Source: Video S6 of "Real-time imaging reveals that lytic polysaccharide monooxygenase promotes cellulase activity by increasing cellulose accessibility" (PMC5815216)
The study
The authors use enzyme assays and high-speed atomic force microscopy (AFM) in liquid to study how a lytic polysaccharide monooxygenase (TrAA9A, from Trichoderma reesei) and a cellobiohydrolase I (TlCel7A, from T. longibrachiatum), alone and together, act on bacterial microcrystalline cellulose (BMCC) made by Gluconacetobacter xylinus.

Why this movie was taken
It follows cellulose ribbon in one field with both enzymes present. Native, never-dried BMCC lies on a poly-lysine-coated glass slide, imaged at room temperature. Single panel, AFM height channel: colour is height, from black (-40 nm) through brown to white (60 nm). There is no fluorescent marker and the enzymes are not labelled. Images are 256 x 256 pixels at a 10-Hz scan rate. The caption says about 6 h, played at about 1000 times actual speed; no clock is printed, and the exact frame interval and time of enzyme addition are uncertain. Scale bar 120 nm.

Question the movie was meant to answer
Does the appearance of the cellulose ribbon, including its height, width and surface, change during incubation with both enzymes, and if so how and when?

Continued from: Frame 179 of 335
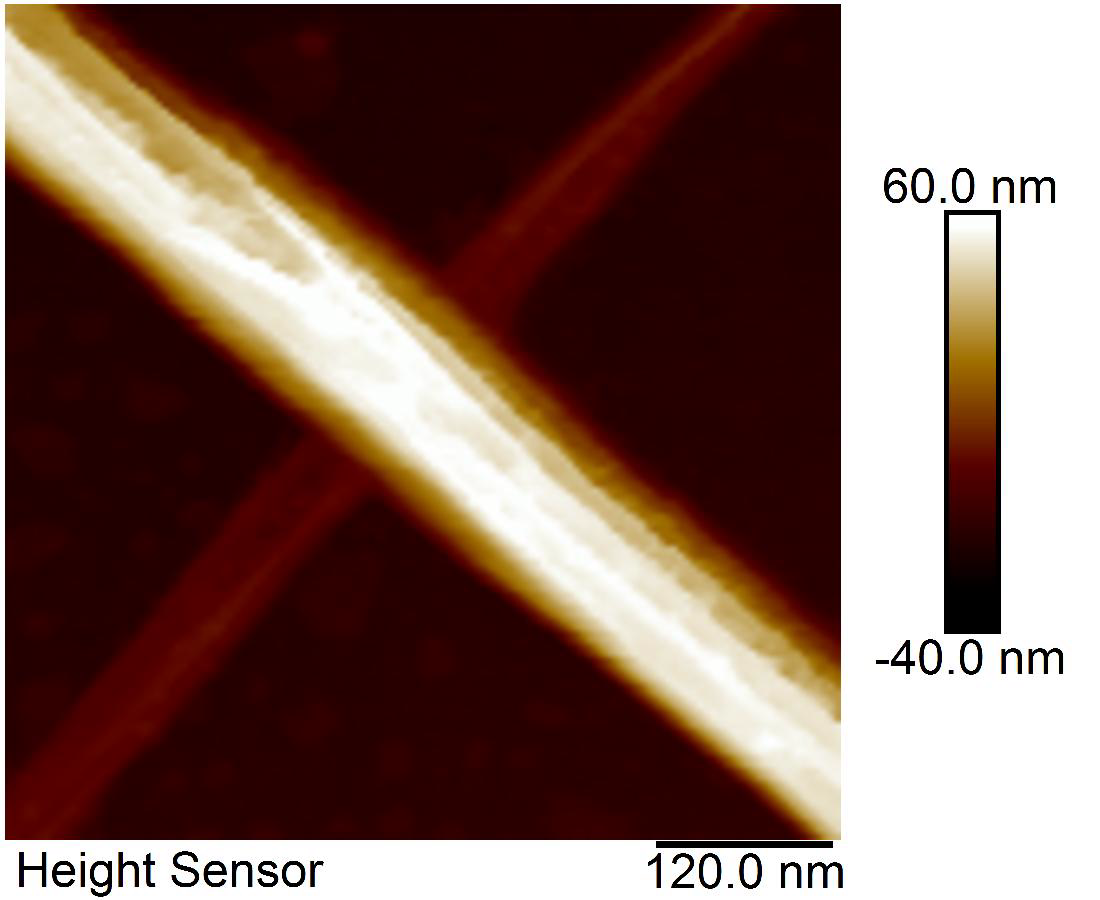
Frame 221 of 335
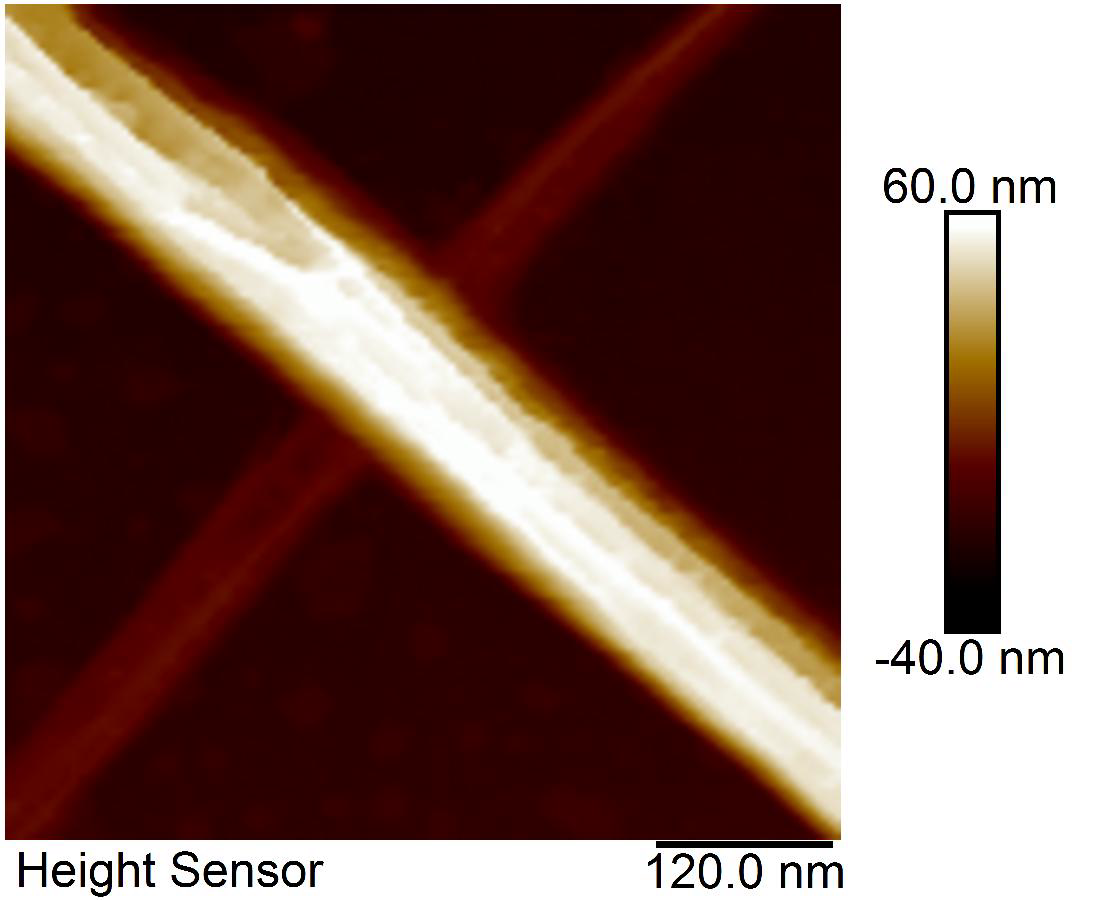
The thick ribbon is still losing surface cellulose along its grain, and the trough is now opening sideways. The strand that formed its outer wall sinks and largely disappears away from the crossing, leaving a short bright remnant near the pointed end. The earlier reading of that strand as a durable survivor therefore no longer holds. With it gone, the trough becomes a shelf stepping down to the flank. A microfibril exposed on two sides would give TlCel7A more chains to reach, and TrAA9A cuts could weaken it, but the tip could also have pushed away a loosened strand.

Ahead of the pointed end, which creeps only slightly forward, small pits appear and recur, with one still present now. They may be new attack sites, though they are near the resolution limit. At the crossing, the broad crest separates into narrower lengthwise ridges with lower bands between them, suggesting that layer-by-layer removal is reaching this stretch.

The whole ribbon narrows by about another 5 nm, mainly on the trough side, while the opposite flank stays smooth. The thinner ribbon is thinning too, unevenly: its two-stranded stretch loses 3 to 5 nm of width as the lower strand fades, whereas its other side of the crossing barely narrows. The same tip scans both stretches, so tip shape alone is an unlikely cause; local digestion or loosening of that strand is more probable.

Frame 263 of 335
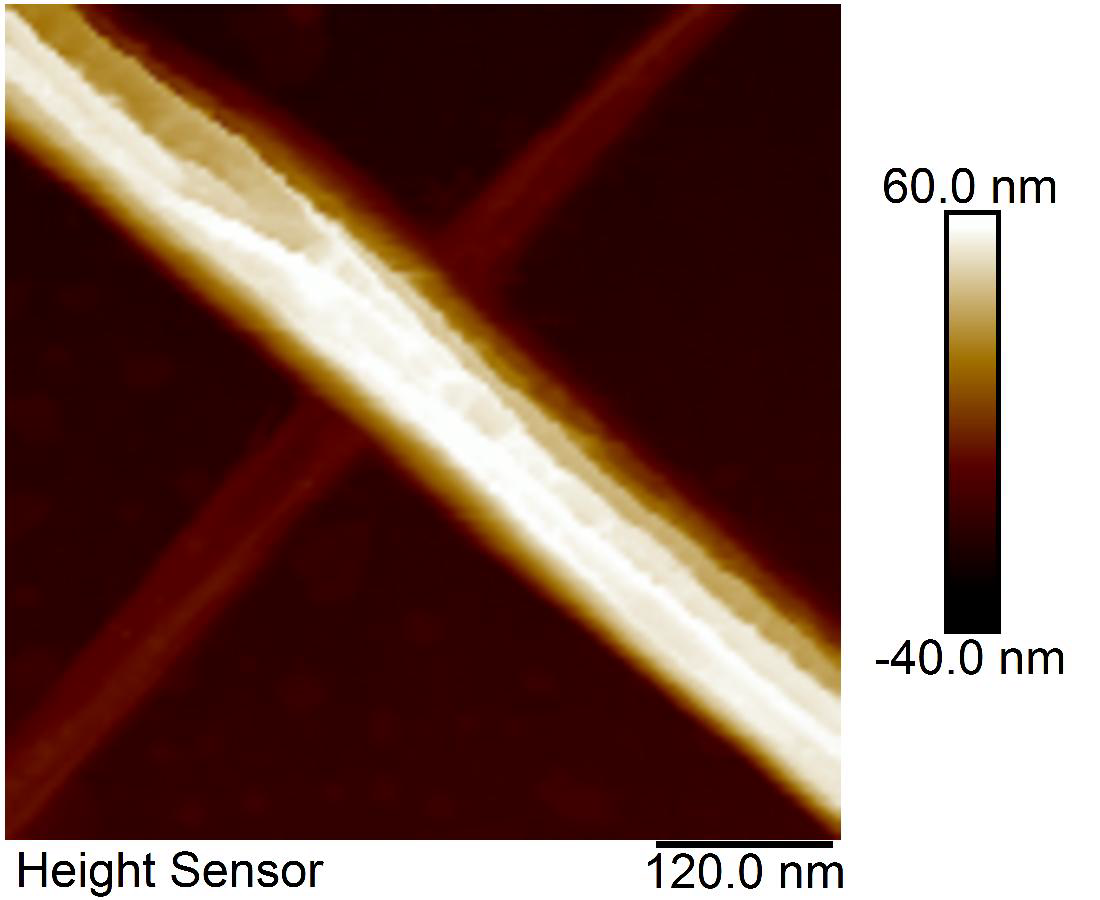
The thick ribbon's surface erosion is now active mainly in the crest over and just past the crossing, while the older trough has nearly stalled. The trough's pointed end holds its place once drift is allowed for. Ahead of it, the small pits give way to a patchy, mottled crest. Late in the interval, a chain of shallow hollows stands out just past the crossing, several tens of nanometres long and separated by thin bridges of cellulose. A narrow strand remains along their outer side. The first trough passed through a similar stage before its bridge vanished, so a second one may be starting.

Separate hollows suggest several starting points rather than one advancing front. TrAA9A cuts creating chain ends for TlCel7A would fit, as would TlCel7A stalling at obstacles; bound material between the hollows could exaggerate the relief. The thick ribbon's narrowing has paused, at about 20 nm less than its early width, and the opposite flank stays smooth, so its loss is now layer by layer from the exposed top. The thinner ribbon's two-stranded stretch continues to slim, by another 4 to 5 nm, as its lower strand fades almost to nothing; the stretch on the other side of the crossing changes far less.

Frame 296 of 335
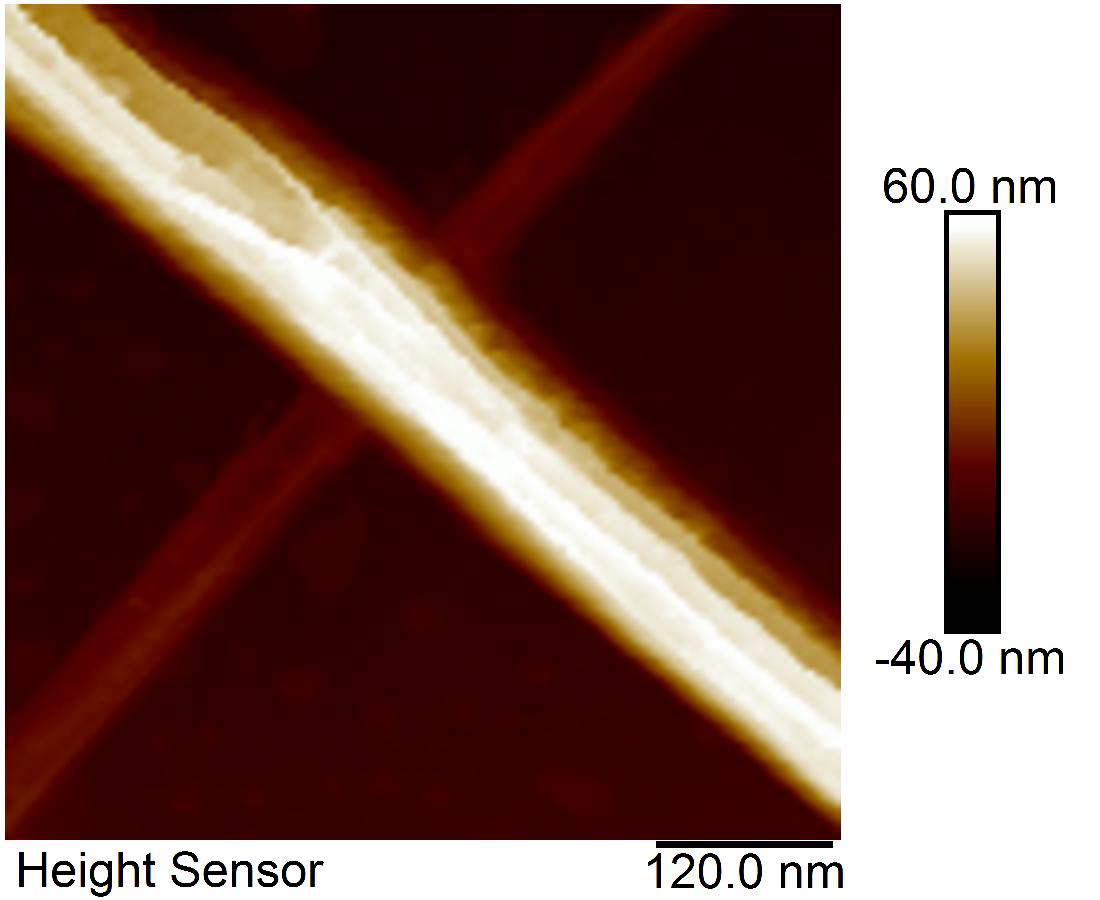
The thick ribbon is still being reworked in layers at its top, but slowly. The separate hollows just past the crossing lose their outlines by about mid-interval, and their bridges mostly fade into a shallow lengthwise band beside a narrow outer ridge. This partly supports the idea of a second trough, since the first also formed by hollows joining. However, the band has not deepened to match it, so some of the earlier relief may have been loose cellulose or bound material that was cleared away. TlCel7A running along chains between TrAA9A-made starting points would smooth the crest this way, though tip wear could soften it too.

The flank on the trough's side becomes more scalloped near the crossing late in the interval, possibly from loosened microfibrils, but this raggedness varies between scans. The old trough's pointed end still holds its place, which suggests resistant packing or stalled enzyme there. The ribbon's core and opposite flank remain intact and its width falls by only about 2 nm. The thinner ribbon narrows by a similarly small amount on both sides of the crossing, little enough for the tip to explain.

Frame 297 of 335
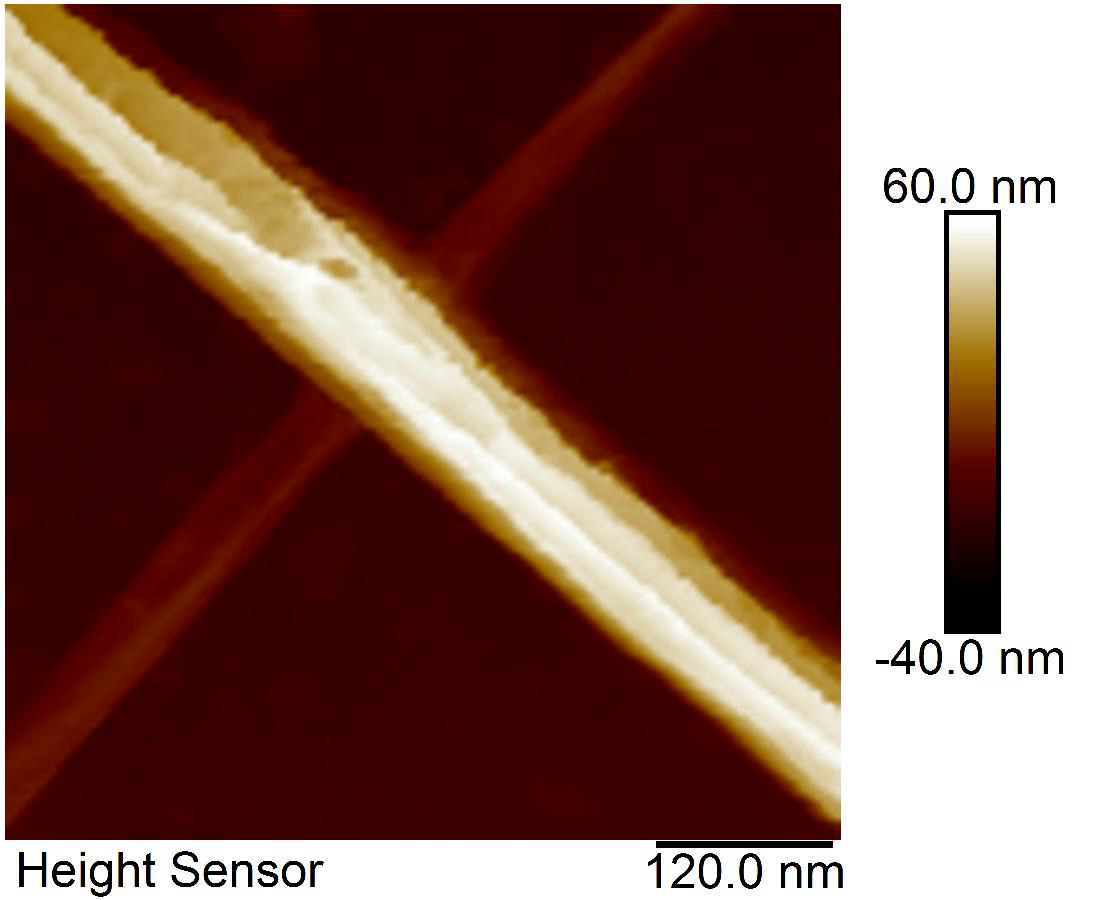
The thick ribbon has a distinct new pit just ahead of the trough's pointed end, but much of the other change in this single scan is probably a sharper tip or a gap in recording. Ridges crispen, both ribbons look narrower, and the trough-side flank loses its blurred skirt all at once, too widespread for attack at individual chain ends. The lower-looking crown therefore cannot be counted as digestion.

The pit, roughly 20 nm long, is separated from the trough by a thin bridge of cellulose. It may have existed earlier, hidden by a blunt tip, since small pits recurred here before. TrAA9A cuts opening chain ends for TlCel7A could start such a pit, and losing the bridge would extend the trough. The trough floor near its end also looks lower, so some material may have been removed there. The earlier smoothing past the crossing now looks at least partly tip-related, while the ribbon's core remains continuous.

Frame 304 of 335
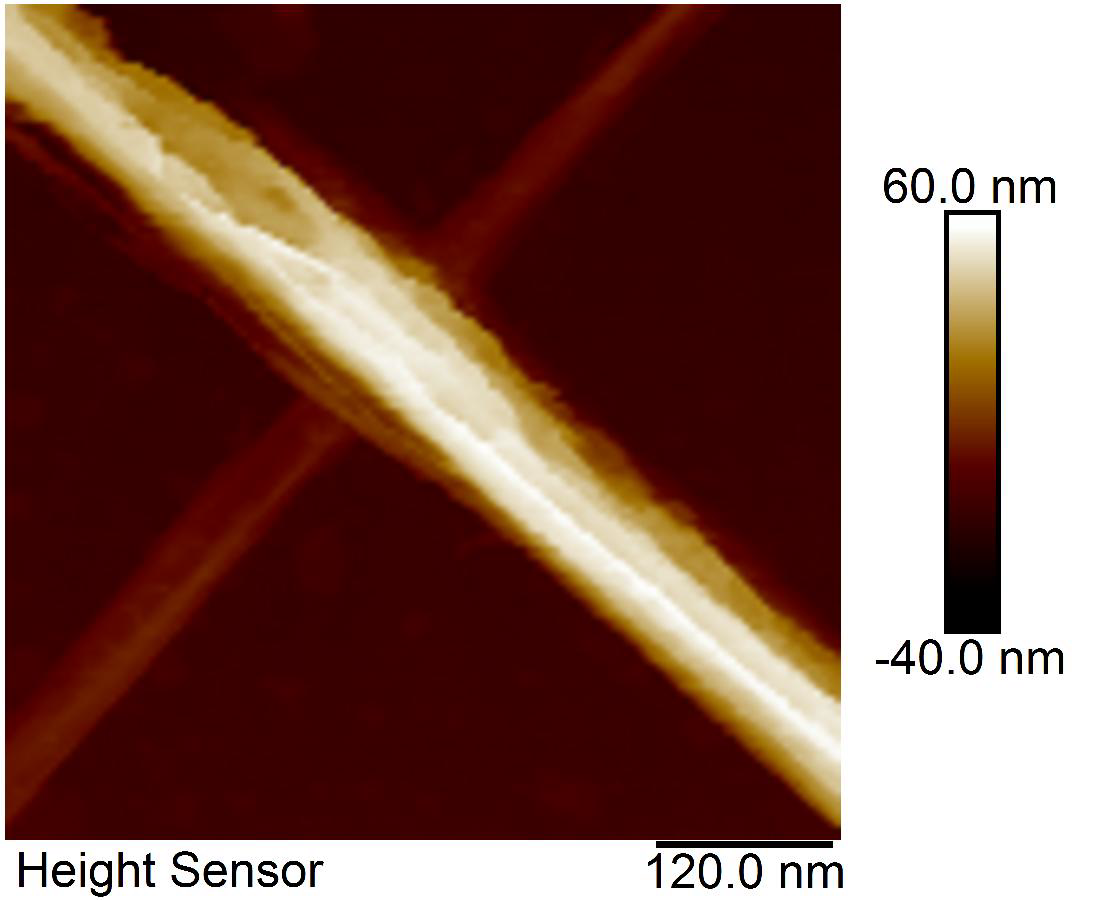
The thick ribbon is now splitting into microfibrils along the flank opposite the trough, which earlier notes called smooth and intact; that no longer holds. Fine strands first separate near the crossing, then within a few scans become several parallel filaments, and the fray extends away from the crossing to several hundred nanometres. The filaments lie low beside the ribbon and still follow its grain, so this is mainly bundle separation rather than proven loss of cellulose. A doubled tip is unlikely because the thinner ribbon and the rest of this flank show no matching copies.

Such rapid opening after slow surface erosion suggests cohesion between microfibrils had been weakening. TrAA9A cuts and chain removal by TlCel7A could do this, exposing fresh surface to both enzymes, while tip force may have pulled the loosened strands apart.

The trough-side flank also becomes ragged, with projections beside and past the crossing. The pit ahead of the trough quickly loses its outline, so it does not establish lasting extension of the trough.

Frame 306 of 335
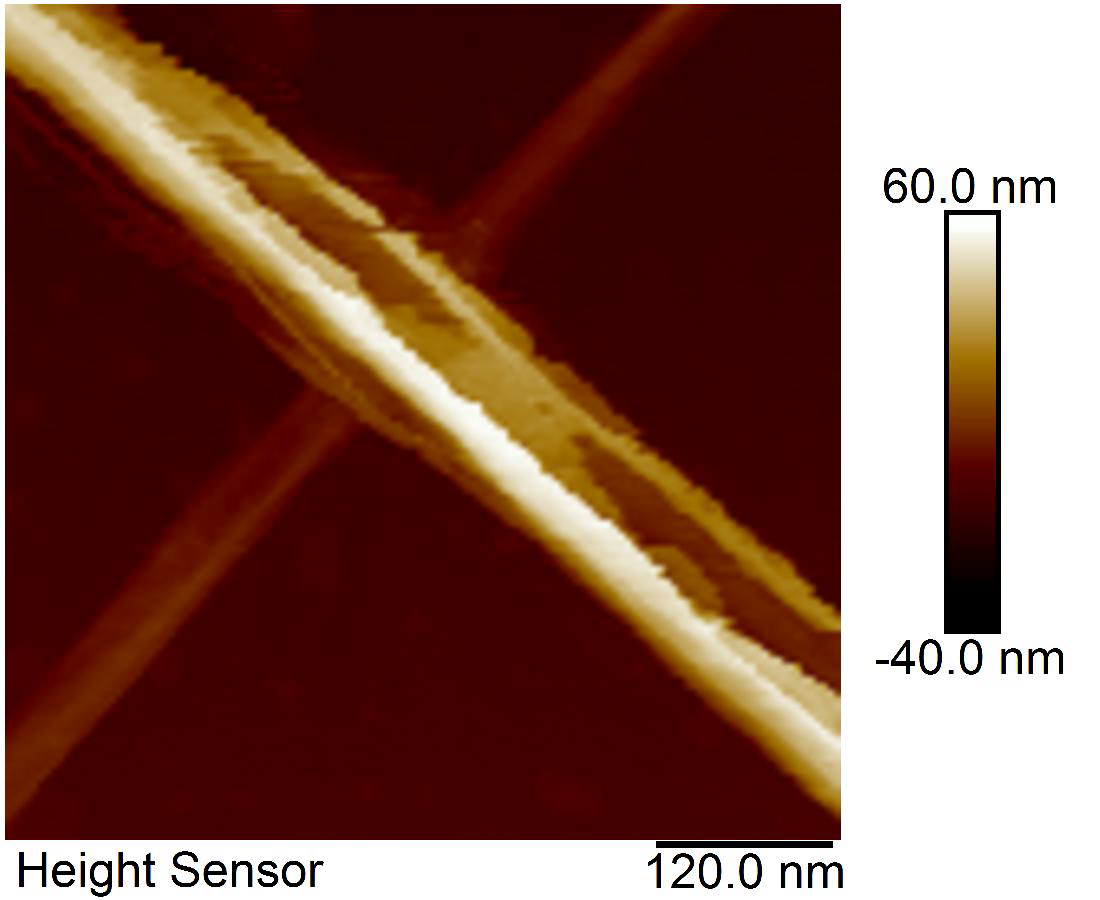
The thick ribbon has split lengthwise into sub-bundles, the first clear failure of its core. In a single scan, the tall crown on the trough side gives way to a lower shelf, leaving a narrow high ridge and a thin outer strand. One gap opens beside the crossing and another farther past it. In that first scan the stretch around the old trough still has nearly its former shape, ending at a ragged boundary, so the bundle probably gave way while the scan was in progress. One scan later the first gap extends back along the old trough's side and the second becomes a wider, continuous slit, with a bridge of cellulose between them. The earlier picture of an intact core no longer holds: past the crossing, the outer strand has shifted outward by about 20 nm.

Such sudden loss of height is too fast for chain-by-chain digestion alone. Probably TrAA9A cuts and TlCel7A removal had weakened cohesion until the bundle gave way; failure partway through a scan also fits a push from the tip. A raised shoulder far past the crossing reaches closer to it again after the split, suggesting that strands are moving as well as being lost. The opposite fray remains attached, and the thinner ribbon does not change over these scans.

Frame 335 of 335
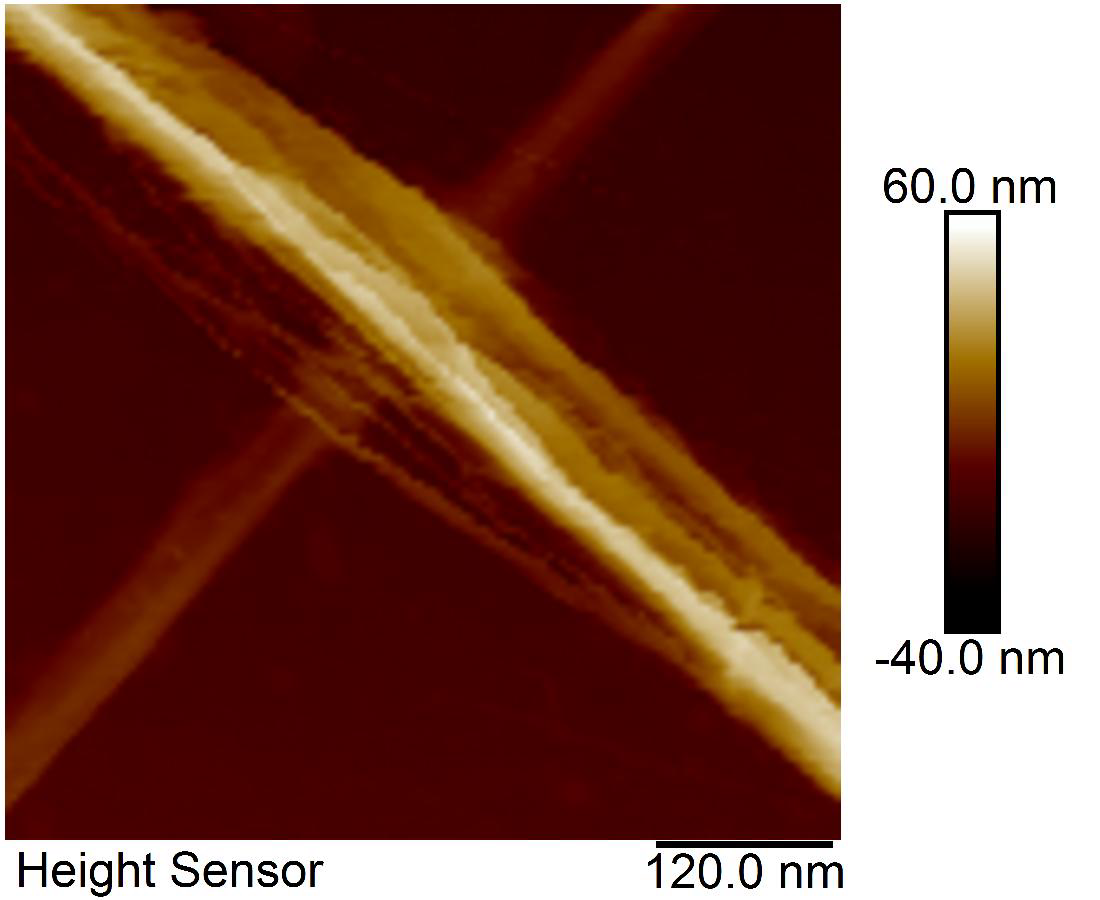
The thick ribbon is relaxing from one tall bundle into a lower, spread sheaf of microfibrils. Early in the interval the cellulose bridge disappears and the two gaps join, but the slit soon fills with strands at intermediate height while the outer strand bows outward at the crossing. Much of the cellulose that seemed lost at the split had therefore probably been displaced. The high ridge narrows and drops by about 10 nm, and it shifts sideways toward the trough side by 10 to 20 nm relative to the glass; near the end it broadens into two strands before the crossing, so bundles are still moving.

On the opposite flank, fine filaments peel away progressively and spread over the glass, some ending up about 60 nm from the main sheaf. A few faint threads also appear on the glass beyond this flank and on the trough side. Near the glass, fray and sheaf together span roughly 170 nm at the crossing, against about 115 nm just before the fraying began.

TrAA9A cuts plus TlCel7A chain removal probably weakened cohesion, giving both enzymes more surface, though the tip may help spread strands. Lower height alone does not measure digestion. The thinner ribbon does not fray, but it loses another 1 to 3 nm of height; its formerly two-stranded stretch is now a single low strand, about 15 nm high against 25 to 27 nm in the second scan. Its loss is therefore gradual rather than abrupt.

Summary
A cellulose ribbon is a bundle of parallel microfibrils held by hydrogen bonding and stacking. In other work, TlCel7A-type enzymes strip chains from their ends and AA9 enzymes cut chains oxidatively, making new ends and weakening fibre cohesion (PMC5223172). If 335 evenly spaced frames span about 6 h, the thick ribbon's top rose by about 8 nm during the first hour (frames 2-53), possibly through loosening or bound material. A hollow opened by about 2.5 h (frame 137) and joined a neighbouring groove into a lengthwise trough by about 3.2 h (frame 179), while the ribbon slowly narrowed. The thinner ribbon lost its second strand on one side of the crossing over the same hours. The trough's front then stood still. At about 5.4 h (frames 298-306) the thick ribbon frayed on one flank and split within a few scans. By the end (frame 335) it was a lower, spread sheaf with fine filaments over the glass. The enzymes probably weakened cohesion until the bundle gave way, perhaps helped by the tip. Hours are loose: 256 lines at 10 Hz would take only about 26 s per scan, and there is a tip change or recording gap at frame 297.

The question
Yes, the ribbon's appearance changes, and the movie shows this clearly. Its surface changes first, from ridged to hollowed and troughed (frames 53, 137, 179). Its width near the top falls by roughly a fifth before the split, from about 104 to 81 nm (frames 53-296), mostly between frames 137 and 221 and more on the trough side; gradual tip sharpening could add to this. After the split, sheaf plus fray spans about 170 nm near the glass, against about 115 nm just before. Height rises by about 8 nm early, falls locally by about 10 nm in the trough, then drops across most of the bundle from frame 305, leaving one narrow ridge. The thinner ribbon also changes, sinking from about 25-27 to 15 nm on one side. The cause is answered only partly. This movie has no enzyme-free or single-enzyme control, so it cannot assign steps to either enzyme, prove synergy, or separate digestion from displacement and tip force. In one of the paper's TrAA9A-only movies (Video S3), fine strands also appear along a ribbon flank late in the recording, so fraying need not require both enzymes.

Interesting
1. The ribbon fails abruptly after hours of slow erosion, apparently partway through one scan (frame 305). Cohesion may have a threshold, beyond which microfibrils separate together. The sequence is clear; the cause is uncertain, especially with the nearby tip change or recording gap. Image enzyme-free and single-enzyme ribbons at several tip forces, and compare with ribbons scanned only at the end.

2. The trough grows by joining hollows, then its pointed end stays fixed to within about 3 nm from frame 221 to 296. Tight packing, a twist or stalled TlCel7A could block it. I am confident in the arrest, but not in its cause. Track labelled TlCel7A there, or add fresh enzyme or TrAA9A reductant mid-run.

3. The thinner ribbon thins gradually and unevenly without ever fraying. On the trough side of the crossing its two strands become one, and its height and width fall by over a third; on the other side it loses less. Different exposed faces, packing, twist, or grip by the poly-lysine could explain this; it is seen in one ribbon, so confidence in any cause is low. Compare many ribbons by thickness, orientation and surface coating.

